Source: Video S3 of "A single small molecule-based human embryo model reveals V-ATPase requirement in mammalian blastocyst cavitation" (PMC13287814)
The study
The authors culture human naive pluripotent stem cells with DMSO, in flat (2D) culture and as 3D embryo models, to study trophectoderm, the outer epithelium of the blastocyst, and how a blastocyst's fluid-filled cavity arises. They ask whether lysosomes take part.

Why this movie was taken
It is part of the live-cell description of lysosomes and cell shape in DMSO-treated culture, filmed from day 3. It appears to be the 2D assay (N2B27 medium, 2% DMSO in that assay); the cell line is not stated for this movie. Red, labelled AF594, is LysoTracker Red (acidic compartments, mainly lysosomes); blue, labelled DAPI, is Hoechst 33342 (DNA); grey is oblique transmitted light (cell outlines and relief). One merged panel. The printed clock gives time after adding the dyes, 0 to 880 min. The methods give imaging every 2 min for lysosome tracking, with red sometimes pooled over about 30 min; whether either applies to this file is unsure. Scale bar 20 µm.

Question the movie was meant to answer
How do the cell layer and the LysoTracker-labelled compartments behave over time under DMSO?

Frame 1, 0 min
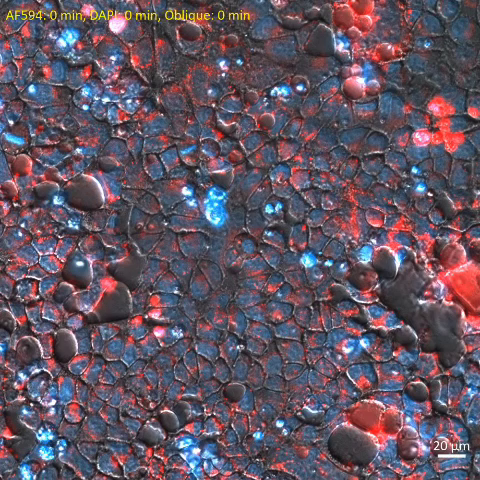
Human naive pluripotent cells at about day 3 in DMSO are packed into an epithelium-like sheet, with polygonal cells roughly 15-20 µm across meeting along sharp borders, each around a Hoechst-stained nucleus. In the blastocyst, trophectoderm seals itself with tight junctions and pumps ions so that water follows and a cavity opens; whether these cells have reached that identity cannot be read from these dyes. LysoTracker is a weak base that becomes trapped where proton pumps keep a compartment acidic, so the small puncta and clusters beside many nuclei are mainly lysosomes, the cell's degradative and membrane-trafficking organelles.

The sheet already holds fluid-like spaces. Smooth, rounded compartments without nuclear stain, many 15-35 µm wide, bulge between or within cells, and one irregular space spans several cells. Most exclude LysoTracker, but some are filled with it, which suggests acidic contents and perhaps a lysosomal origin; dye-loaded dying cells or overlying signal could look similar. A single plane cannot separate giant vacuoles from extracellular lumens. Compact, intensely Hoechst-positive bodies are probably condensed nuclei of dying cells.

The recording can test whether lysosomes gather, fuse or discharge near these spaces, and whether the spaces grow, merge or lose acidity as the cells change shape.

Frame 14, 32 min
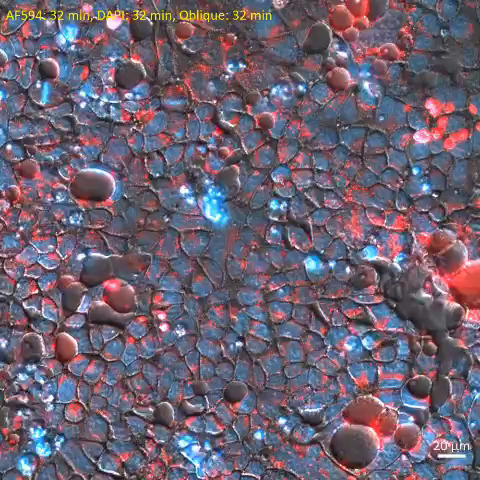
The fluid-like spaces are much more dynamic than the cells around them. While the sheet stays packed and polygonal, spaces shrink, refill and change shape within minutes. Near the lower-left group, one space collapses almost completely by 8 min and a similar one occupies the site by 20 min. The large space above narrows at 24 min and is broad again at 32 min. This suggests fluid shifting between connected spaces, squeezed by the surrounding cells, though movement through the focal plane could contribute. The irregular multicellular space also sends a lobe downward between cells.

Some compartments gain LysoTracker. A smooth oval at the lower left goes from nearly unlabelled to clearly filled, and an angular space rounds up beside a bright lysosomal cluster before a labelled compartment occupies its place, with an unlabelled space below. Acidification, perhaps by lysosome fusion, would fit, but no fusion is resolved, and slow dye entry soon after addition could also raise the signal. Stronger nuclear Hoechst probably reflects continuing uptake.

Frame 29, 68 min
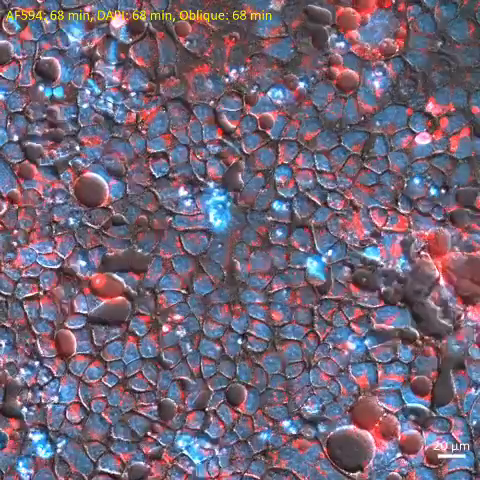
The fluid spaces keep dividing and rejoining while the sheet stays closed. The lobe below the irregular multicellular space detaches by 40 min and rounds up by 48 min. It then joins an elongated space beneath it by about 64 min, forming a dumbbell. This fits fluid moving through narrow gaps between cells, which probably squeeze shut and reopen.

Other compartments seem more self-contained. The large left oval contracts to a sphere by 40 min and holds that shape, and a smaller compartment near the lower-right cluster gradually gains LysoTracker as it rounds. A curved nucleus pressed against the smaller one suggests a vacuole inside the cell. The very large labelled compartment at the right edge dims by 68 min, through dilution, lost acidity or a focus change.

The cells are still proliferating: near the upper left, a bar of Hoechst-stained chromosomes, a metaphase plate, has separated into two masses by 68 min. DMSO has therefore not stopped division here.

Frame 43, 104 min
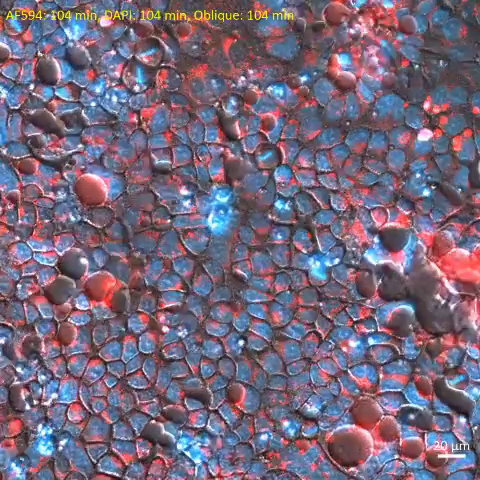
Self-contained compartments are acidifying while the connected spaces keep exchanging fluid. The left sphere gains most of its LysoTracker between about 64 and 88 min, and the very large compartment at the lower right gains it steadily and is still brightening at 104 min, both with little change in size. This fits proton pumping or lysosome delivery better than sudden fusion with one large acidic body; slow dye entry remains possible. The irregular multicellular space stays unlabelled. It pushes up a lobe by 80 min, which necks at 92 min and separates by 100 min. Just below, a new compartment swells within minutes beside a curved nucleus.

At the upper right, a large cell ringed by LysoTracker-filled vacuoles contracts but keeps its ring through about 88 min, then breaks up into scattered acidic material by 96 min, probably by collapse or death.

Several cells round up with metaphase plates; at the right edge, the elongated space bends around one, suggesting that mitotic rounding helps displace fluid.

The right-edge compartment's sharp dip at 68 min reverses within minutes, but by 104 min its label is still little more than half of its starting level. Dilution or partial loss of acidity would fit, though focus could contribute.

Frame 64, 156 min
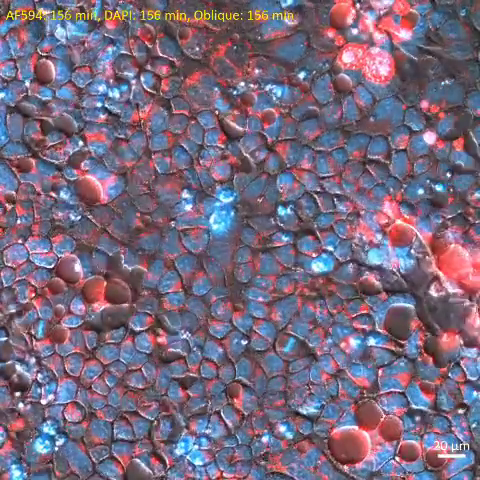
Several compartments now acidify quickly as they shrink. The dome above the irregular multicellular space stays unlabelled through 128 min, rounds up by 140 min, and is clearly LysoTracker-filled by 156 min. The upper-left oval and a member of the left cluster also end smaller and labelled. Water loss could concentrate acidic contents, while lysosomes fusing with the compartment could bring in pumps and acid; no fusion is resolved, so the order of cause is open. Because the dome changes late while its neighbours do not, slow dye entry alone is a weaker explanation.

Volume remains reversible elsewhere. The compartment below the irregular space swells until about 140 min, pressing on a Hoechst-stained nucleus, then partly contracts with little label. Unlabelled spaces around the left cluster expand until 148 min, then partly recede.

At the upper right, the scattered acidic material gives way to two rounded, granular LysoTracker-rich bodies, probably dying cells or cells clearing debris. New metaphase plates show that division continues.

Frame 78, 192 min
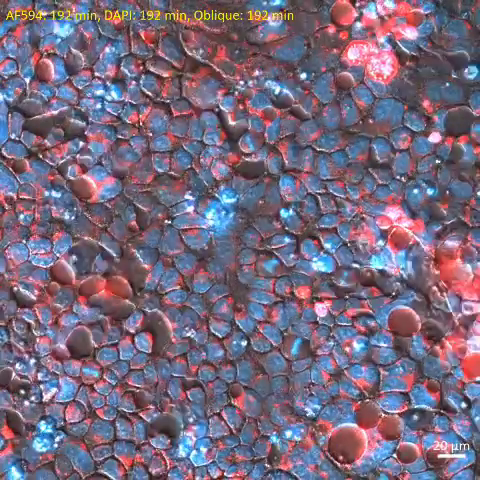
The large compartment below the irregular multicellular space now acidifies without obvious shrinkage. It rounds up by about 168 min, gains LysoTracker from 172 min and is evenly filled by 192 min, still about 23 µm wide. Water loss alone therefore explains this poorly; proton pumping in its membrane or many small lysosomal fusions fit better, although no fusion is resolved. Its late change, like the dome's, also argues against slow dye entry alone. The right member of the left cluster fills with label too.

The irregular space follows a different course: it stays unlabelled and loses most of its broad profile between 160 and 172 min, leaving narrow folds. Elongated spaces appear between cells below it at about 168 min, so fluid probably drains along cell borders, though focus shift could contribute. Beside the left cluster, an unlabelled space swells until about 172 min and recedes by 192 min, while others enlarge nearby.

One rounded cell keeps its metaphase plate throughout these 36 min, perhaps indicating delayed anaphase.

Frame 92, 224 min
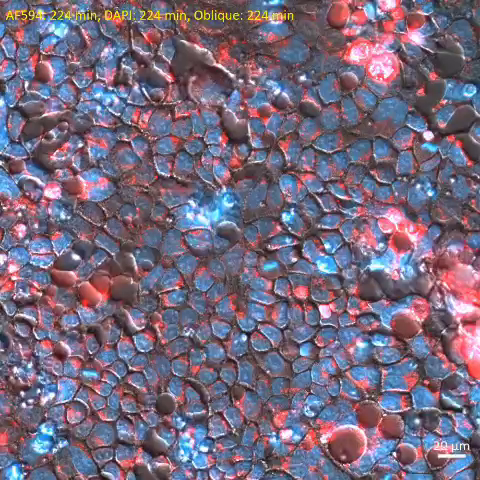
The connected fluid spaces refill and relocate while the acidified compartments mostly persist, making the difference between the two clearer. Beneath the labelled dome, pockets along one arm of the irregular multicellular space join into a nearly LysoTracker-free chain by about 212 min. The main body of that space stays reduced to folds, so its collapse is only partly reversed. Elsewhere, in an upper region where cells were packed at 192 min, a new unlabelled space opens between about 212 and 220 min. A chain of spaces also swells at the upper right, as two left-side spaces shrink or disappear at different times, near 204 and 216 min. Such staggered changes suggest local redistribution of fluid along cell borders rather than sheet-wide secretion, although no direct route is visible.

The large labelled spheres at the lower right barely change; the newly acidified one below the irregular space contracts slightly but keeps its label, consistent with sealed, membrane-bound vacuoles.

The long-held metaphase plate becomes a compact chromatin mass by about 208 min. With no clear sister resolved, division is not confirmed. Another plate at the lower left persists throughout, and a new one forms at the upper right by about 212 min.

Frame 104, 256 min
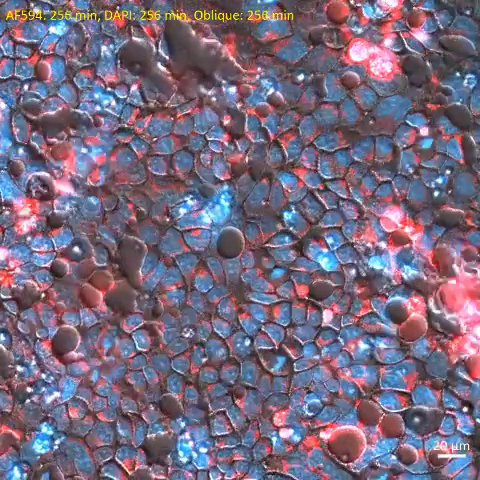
Acidification now looks reversible in some compartments. In the left cluster, the outer labelled oval loses most of its LysoTracker by 232 min, as a larger unlabelled profile takes its place. This profile swells through 240 min, then shrinks rapidly to a small compartment. Joining with its unlabelled neighbour could dilute the acid, and a leak could neutralise it; the join is not resolved, and one compartment sliding over another remains possible. The idea that labelled compartments are sealed therefore needs qualifying.

On the right, an unlabelled compartment swells against a labelled sphere by 244 min and flattens it. Both are rounded by 252 min with their difference in label preserved, so a membrane probably keeps their contents apart despite the pressure.

The largest change is in the upper region, where the newly opened space grows more than threefold in profile, from about 300 to 1,000 µm², and a second lobe opens beside it. Bordering cells round up or are displaced as it spreads. Beside the central Hoechst-bright cluster, a cup-like space inflates by 236 min into a smooth, unlabelled oval about 20 µm wide. The right-hand chain disappears early, so fluid is still being redistributed unevenly.

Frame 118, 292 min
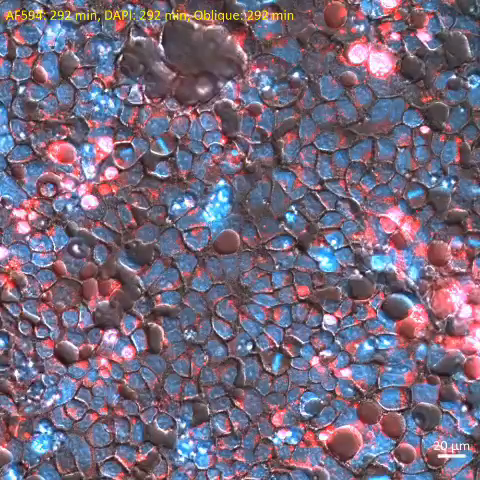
The smooth oval that inflated beside the central Hoechst-bright cluster now acidifies. It is still nearly free of LysoTracker at 264 min, then gains label evenly from about 268 min and is clearly filled by 280-284 min. It keeps its width but shortens to a sphere about 19 µm across, so proton pumping or lysosomal delivery probably acts alongside modest water loss. This repeats the sequence of swelling, rounding and then acidifying; no fusion is resolved.

Around the left cluster, fluid seems to pass between connected spaces. The upper unlabelled lobe narrows to a strand by 268 min as pockets below it swell; these peak near 280 min, then collapse by 292 min. The labelled neighbours persist. The new upper space inflates into a broad, lobed multicellular cavity, with its largest lobe about 60 µm wide and still almost unlabelled, suggesting a non-acidic lumen.

Rounded bodies rich in LysoTracker and Hoechst gather at the left, probably dying or engulfed cells. At the upper right, a plate held for more than 40 min separates into two chromatin masses at about 260-264 min, and two neighbouring nuclei are clear by 280-292 min, so the sheet is still dividing. The lower-central plate persists throughout.

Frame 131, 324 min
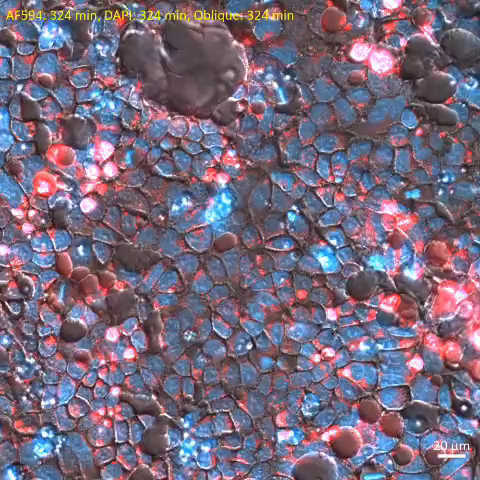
The connected fluid spaces are enlarging and joining, while acidified compartments keep their label. The upper multicellular cavity merges its lobes into a smoother space about 85-90 µm wide, and its profile nearly doubles, from about 1,700 to 3,200 µm². Its lower, faintly LysoTracker-labelled dome loses its separate outline from about 308 min, and the merged cavity is nearly unlabelled, so a small acidic volume may have mixed into a larger one, although no opening is resolved. The upper-right chain also swells, mostly after 308 min, but the left-cluster pockets swell and then collapse by 324 min, so filling is still local.

On the right, the unlabelled oval pressing on a labelled sphere shrinks abruptly between 308 and 312 min. Labelled compartments move into its place and a new unlabelled space opens above. Release of its fluid probably let the neighbours shift, with separate membranes preserving their contents.

At the left, a ring-like body becomes strongly LysoTracker-positive within about 8 min, by 300 min, possibly a dying or engulfed cell acidifying. The lower-central metaphase plate, held for about 50 min, becomes a compact mass by about 308 min; division is unconfirmed.

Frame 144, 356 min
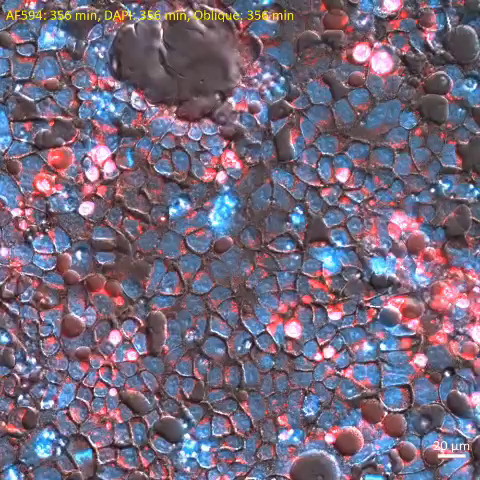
Another rounded compartment acidifies without visible shrinkage. Below the left cluster, a compartment about 17 µm across stays nearly free of LysoTracker through 332 min, begins to label around 340 min and is clearly filled by 356 min. This again favours proton pumping or delivery by many small lysosomes over concentration by water loss, although no fusion is resolved.

The connected spaces keep trading volume. Beside that cluster, one pocket swells until about 344 min as the one below it disappears, then itself collapses to folds by 356 min. The upper-right chain breaks into smaller compartments, while the multicellular cavity stays about 90 µm wide and unlabelled, so it now holds its fluid better than its neighbours do.

On the right, an unlabelled oval shrinks sharply after 344 min, while another below it has rounded up beside an acidic compartment; a direct transfer is possible but unseen. Nearby, the compact LysoTracker-rich mass disperses into smaller granules, mainly after 344 min, probably as dying or engulfed material breaks up.

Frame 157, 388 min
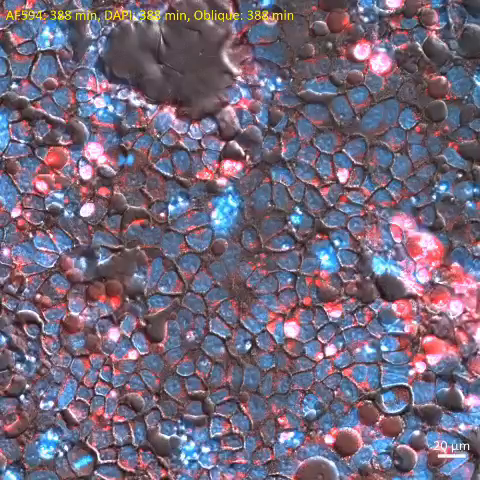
Acidification and fluid exchange again run side by side, even in neighbouring compartments. At the upper right, a rounded, nearly unlabelled compartment becomes LysoTracker-positive by about 372 min and ends slightly smaller, while the one just below it rounds up without comparable labelling. Acidification therefore seems to be switched on one compartment at a time, probably by pump or lysosome delivery, although no fusion is resolved.

The connected spaces stay labile. At the lower right, two unlabelled pockets form a continuous column by about 380 min, which shortens sharply between 384 and 388 min. The left-cluster folds refill, and pockets open below the multicellular cavity. That cavity keeps its width of over 90 µm, but its border becomes scalloped, perhaps as bordering cells push inward.

On the right, dispersed LysoTracker-rich material gives way to larger, brighter masses, possibly dying or engulfed material gathering. A metaphase plate at the left separates into two chromatin masses by 388 min, so anaphase still proceeds; the lower-left plate remains unresolved.

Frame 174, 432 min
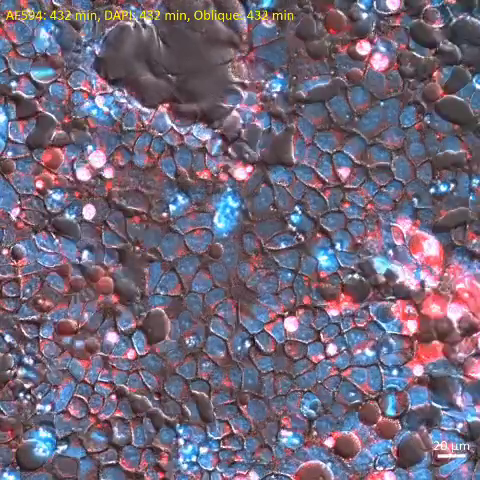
Cells are entering mitosis while the acidic vacuoles beside them persist. At the lower right, a cell already rounded at 388 min condenses its chromatin by 396 min and aligns it into a metaphase plate by about 408-416 min, with no separation by 432 min. Two LysoTracker-filled compartments against it keep their label and nearly their shape, so they tolerate division next door. At the upper left, another rounded cell shows a plate from about 404 min that changes orientation, probably spindle rotation.

Fluid again redistributes unevenly. The upper-right unlabelled compartments swell, and an angular space opens below the multicellular cavity by about 416 min, while the broad pocket beside the left cluster shrinks. The cavity stays about 100 µm wide and non-acidic, though folded. Below the left cluster, a bent space rounds into an oval 20-25 µm long, with little label so far; earlier compartments often acidified after this stage. On the right, unlabelled compartments wedge among LysoTracker-rich masses, mainly after 408 min, without obviously taking up their label.

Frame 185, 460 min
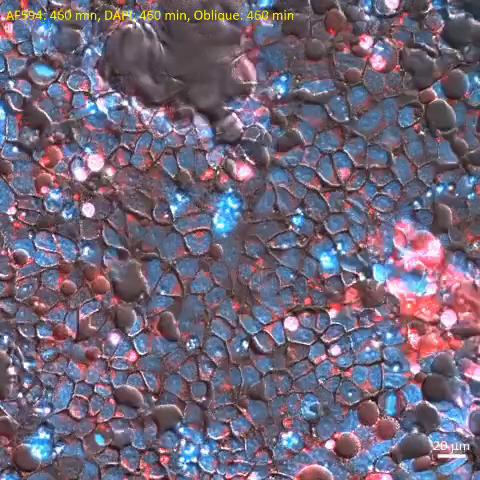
The fluid spaces beside the dying-cell region collapse abruptly while acidic material spreads into the room they leave. On the right, unlabelled compartments stay wedged among LysoTracker-rich masses through 440 min, but most are lost by 444 min, and label-rich, granular material occupies their site through 460 min. Sudden drainage or rupture, with neighbouring debris pushed in, fits this better than gradual acidification of the spaces; a focus shift could contribute.

The oval below the left cluster does not go on from rounding to acidify. It drains almost completely by 444 min and refills to a smaller, unlabelled profile by 456-460 min, so it behaves like a connected space between cells, and rounding alone does not mark a compartment that will acidify. Beside it, another space refills from about 448 min to some 25-30 µm long. The angular space below the multicellular cavity drains by about 444 min, while the cavity widens to just over 100 µm and stays folded.

The lower-right and upper-left metaphase plates have now persisted for over 40 min without resolved separation. Light exposure may contribute, as strong blue illumination prolongs mitosis in cultured human cells (PMC10620154), but DMSO or crowding could too.

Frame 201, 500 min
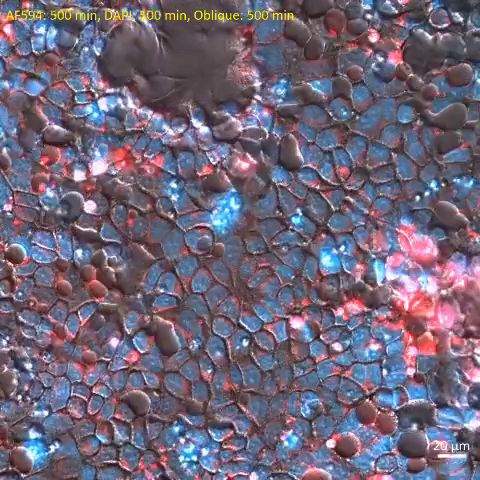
The lower-right cell now divides, so its long metaphase was a delay and not an arrest. It still holds a Hoechst-stained plate at 472 min; the chromatin changes shape at 476-480 min and lies in two side-by-side masses at about 484 min, and by 492-500 min a border is visible between two neighbouring nuclei. The upper-left plate also resolves: a broad nucleus replaces it by about 480 min, and a dimmer nucleus shows beside it from about 492 min, probably its sister partly out of focus. The spindle checkpoint has evidently been satisfied in the first cell and probably in the second.

Just above the lower-right cell, unlabelled spaces form a tall column by 480 min, round up at 484 min, then collapse to folds by 492 min, whereas the LysoTracker-filled pair below barely changes. Such rapid loss again suggests drainage through a connected route. The pocket beside the left cluster also collapses, while upper-right spaces broaden into a scalloped chamber about 55 µm wide.

The multicellular cavity keeps its width but withdraws its lower lobe. The smooth labelled compartment at its edge becomes granular from about 480 min, perhaps breaking up. No discharge into the still unlabelled cavity is visible.

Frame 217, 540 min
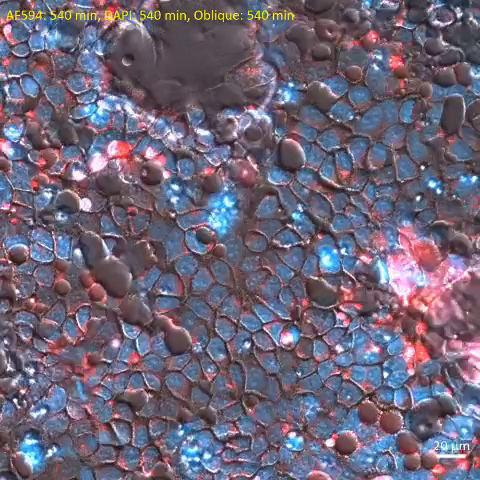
The left-side fluid spaces briefly line up into a nearly continuous channel. The pocket beside the left cluster refills by 508 min and narrows by about 520-528 min, while a space opens below it and links to the expanded oval that never clearly acidified. By 540 min the pocket is full again and the row remains, as expected if unlabelled fluid moves along cell borders.

At the lower right, a roughly 21 µm unlabelled compartment seems to become a smaller, LysoTracker-filled one between about 516 and 540 min, repeating shrinkage with acidification. Its older labelled neighbours barely change.

In the dying-cell region, a broad, folded, only weakly labelled space replaces bright masses from about 520 min. Swelling fluid probably displaces or dilutes acidic material, though a focus shift could contribute. Nearby, a body rich in Hoechst and LysoTracker comes to lie within a rounded cell outline, possibly engulfed debris or a dying cell.

The multicellular cavity widens to about 110 µm and stays non-acidic. A small, smooth unlabelled sphere, probably a shed bleb, appears inside it near its left wall from about 520 min. The upper-right chamber breaks into smaller compartments.

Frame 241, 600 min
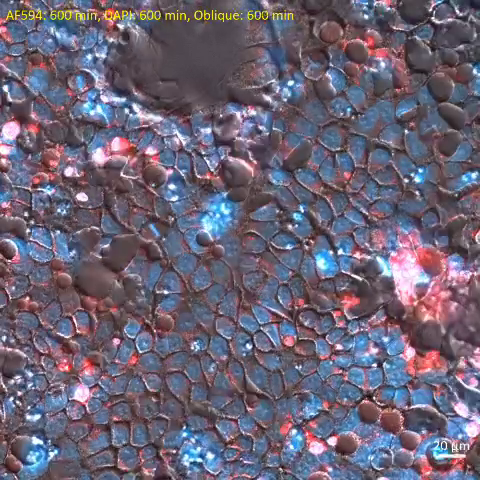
Where the unlabelled oval stood, a small acidic sphere now remains. The left-side channel breaks up; the oval rounds up by 568 min and collapses sharply by 576-580 min, and a sphere about 12-14 µm wide holds its site, unlabelled at first and LysoTracker-positive by about 600 min. Shrinkage therefore comes before the label here. If the sphere is the oval sealed off from the channel, water loss would concentrate acid as pumps or lysosomes deliver it; it may instead be a separate vacuole left beside a draining space. Fluid may also have moved toward the pocket, because an unlabelled angular space opens beside it from 568 min and expands as the oval disappears.

The lower-right acidic spheres persist, and LysoTracker puncta stud their rims, as if small lysosomes dock there; fusion remains unresolved.

The mixed Hoechst-LysoTracker body below centre becomes smaller and more evenly acidic beside a separate nucleus within one cell outline by 568-600 min, favouring engulfed debris being digested. In the dying-cell region, rounded unlabelled compartments reappear beside acidic masses by 588 min. The multicellular cavity remains broad, about 115 µm, and non-acidic, with blurred, folded borders.

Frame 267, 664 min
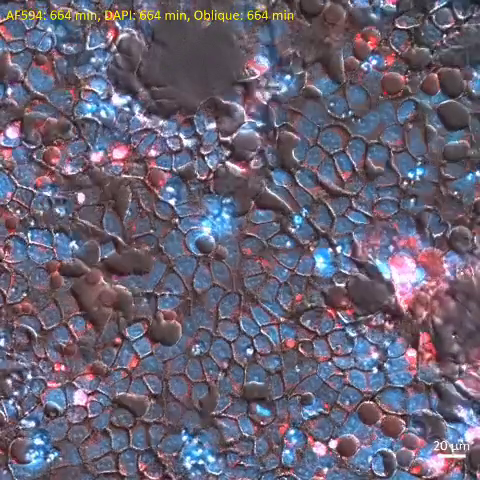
The small sphere left below the left cluster goes on acidifying. Its LysoTracker signal roughly doubles between about 600 and 616 min and stays raised until about 648 min, at a time when label across the sheet is fading, so this is unlikely to be only a dye effect. Proton pumping or delivery by lysosomes would fit. Compact, strongly LysoTracker-positive spots lie against or over other fluid compartments in and above this cluster until about 640 min; they could be lysosomes or debris at the membrane, but no fusion is resolved and mere overlap remains possible.

Beside the central Hoechst-bright cluster, another vacuole swells from about 10 to 13 µm, mostly by 620 min, without gaining label. A crescent-shaped nucleus wraps around it, strongly suggesting that it lies inside the cell.

At the lower centre, a cell rounds up and forms a metaphase plate by about 616-624 min, which later reorients, probably as its spindle rotates. Unlabelled spaces open around it, possibly through local displacement of fluid.

At the multicellular cavity's right border, a granular cell fragments from about 640 min and leaves a compact LysoTracker-rich body, probably dying, while the cavity persists. In the right dying-cell region, fibrous acidic material condenses into a rounded mass beside enlarging unlabelled fluid.

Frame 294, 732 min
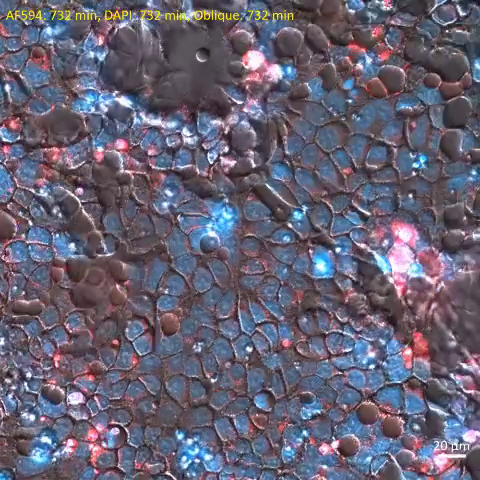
Dying cells appear to be shedding material into the multicellular cavity. At its right border, the LysoTracker-rich mass enlarges early; a smooth unlabelled sphere lies beside it by 688 min and then drifts inward, about 30 µm by 712 min and little farther by 732 min. Free drift supports an open, extracellular lumen rather than one giant vacuole; the sphere is probably a cell bleb. Folded borders also encroach on the lumen.

Below the left cluster, a small acidic sphere lies against an unlabelled compartment at 664 min; by about 700 min one labelled sphere occupies the site. Fusion with water loss would fit, but drainage beside an enlarging acidic vacuole also could. At the upper right, an unlabelled compartment expands from 708 min and deforms an acidic one, whose label and studded rim of puncta persist.

An unlabelled space right of the granular cells rounds up by 708 min and collapses by 720 min, again suggesting drainage. The lower-centre cell has left metaphase by about 680 min. An upper-right cell holds a plate at 688-704 min, then a compact mass; division remains unconfirmed in both.

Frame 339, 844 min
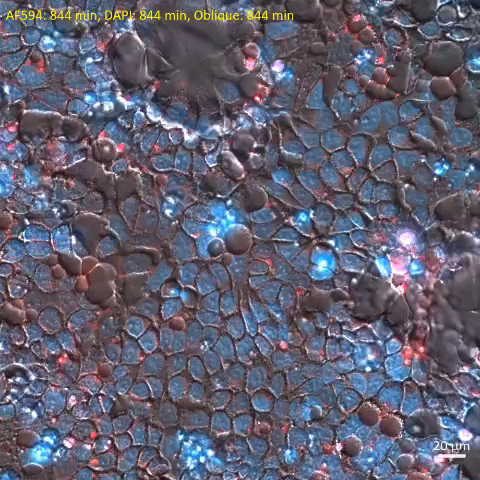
A new fluid compartment swells beside the central Hoechst-bright cluster, then rounds up and starts to acidify, repeating the earlier pattern. It opens between 768 and 788 min, is a tall oval by 808 min and is a sphere about 19 µm wide by 844 min. It stays close to unlabelled through about 836 min and begins to gain LysoTracker at 840-844 min. The signal looks faint only because label has faded across the sheet by now, even in the long-lived acidic spheres at the lower right. The nucleus-wrapped vacuole beside it stays separate and unlabelled for hours, so not every intracellular vacuole acidifies.

In the left cluster, unlabelled compartments enlarge by 788 min, and by 844 min labelled spheres press against unlabelled ones; separate membranes probably preserve the difference. The older acidic sphere below shrinks early, from about 19 to 13 µm, while the lower-right acidic spheres persist.

The drifting sphere leaves the multicellular cavity by 768 min. Folds then radiate across its floor and Hoechst-stained nuclei show at its lower edge, probably flattened, stretched cells, though a focus shift could also reveal them. The LysoTracker-rich mass at its right border shrinks into smaller bodies, so debris is probably dispersing or being digested.

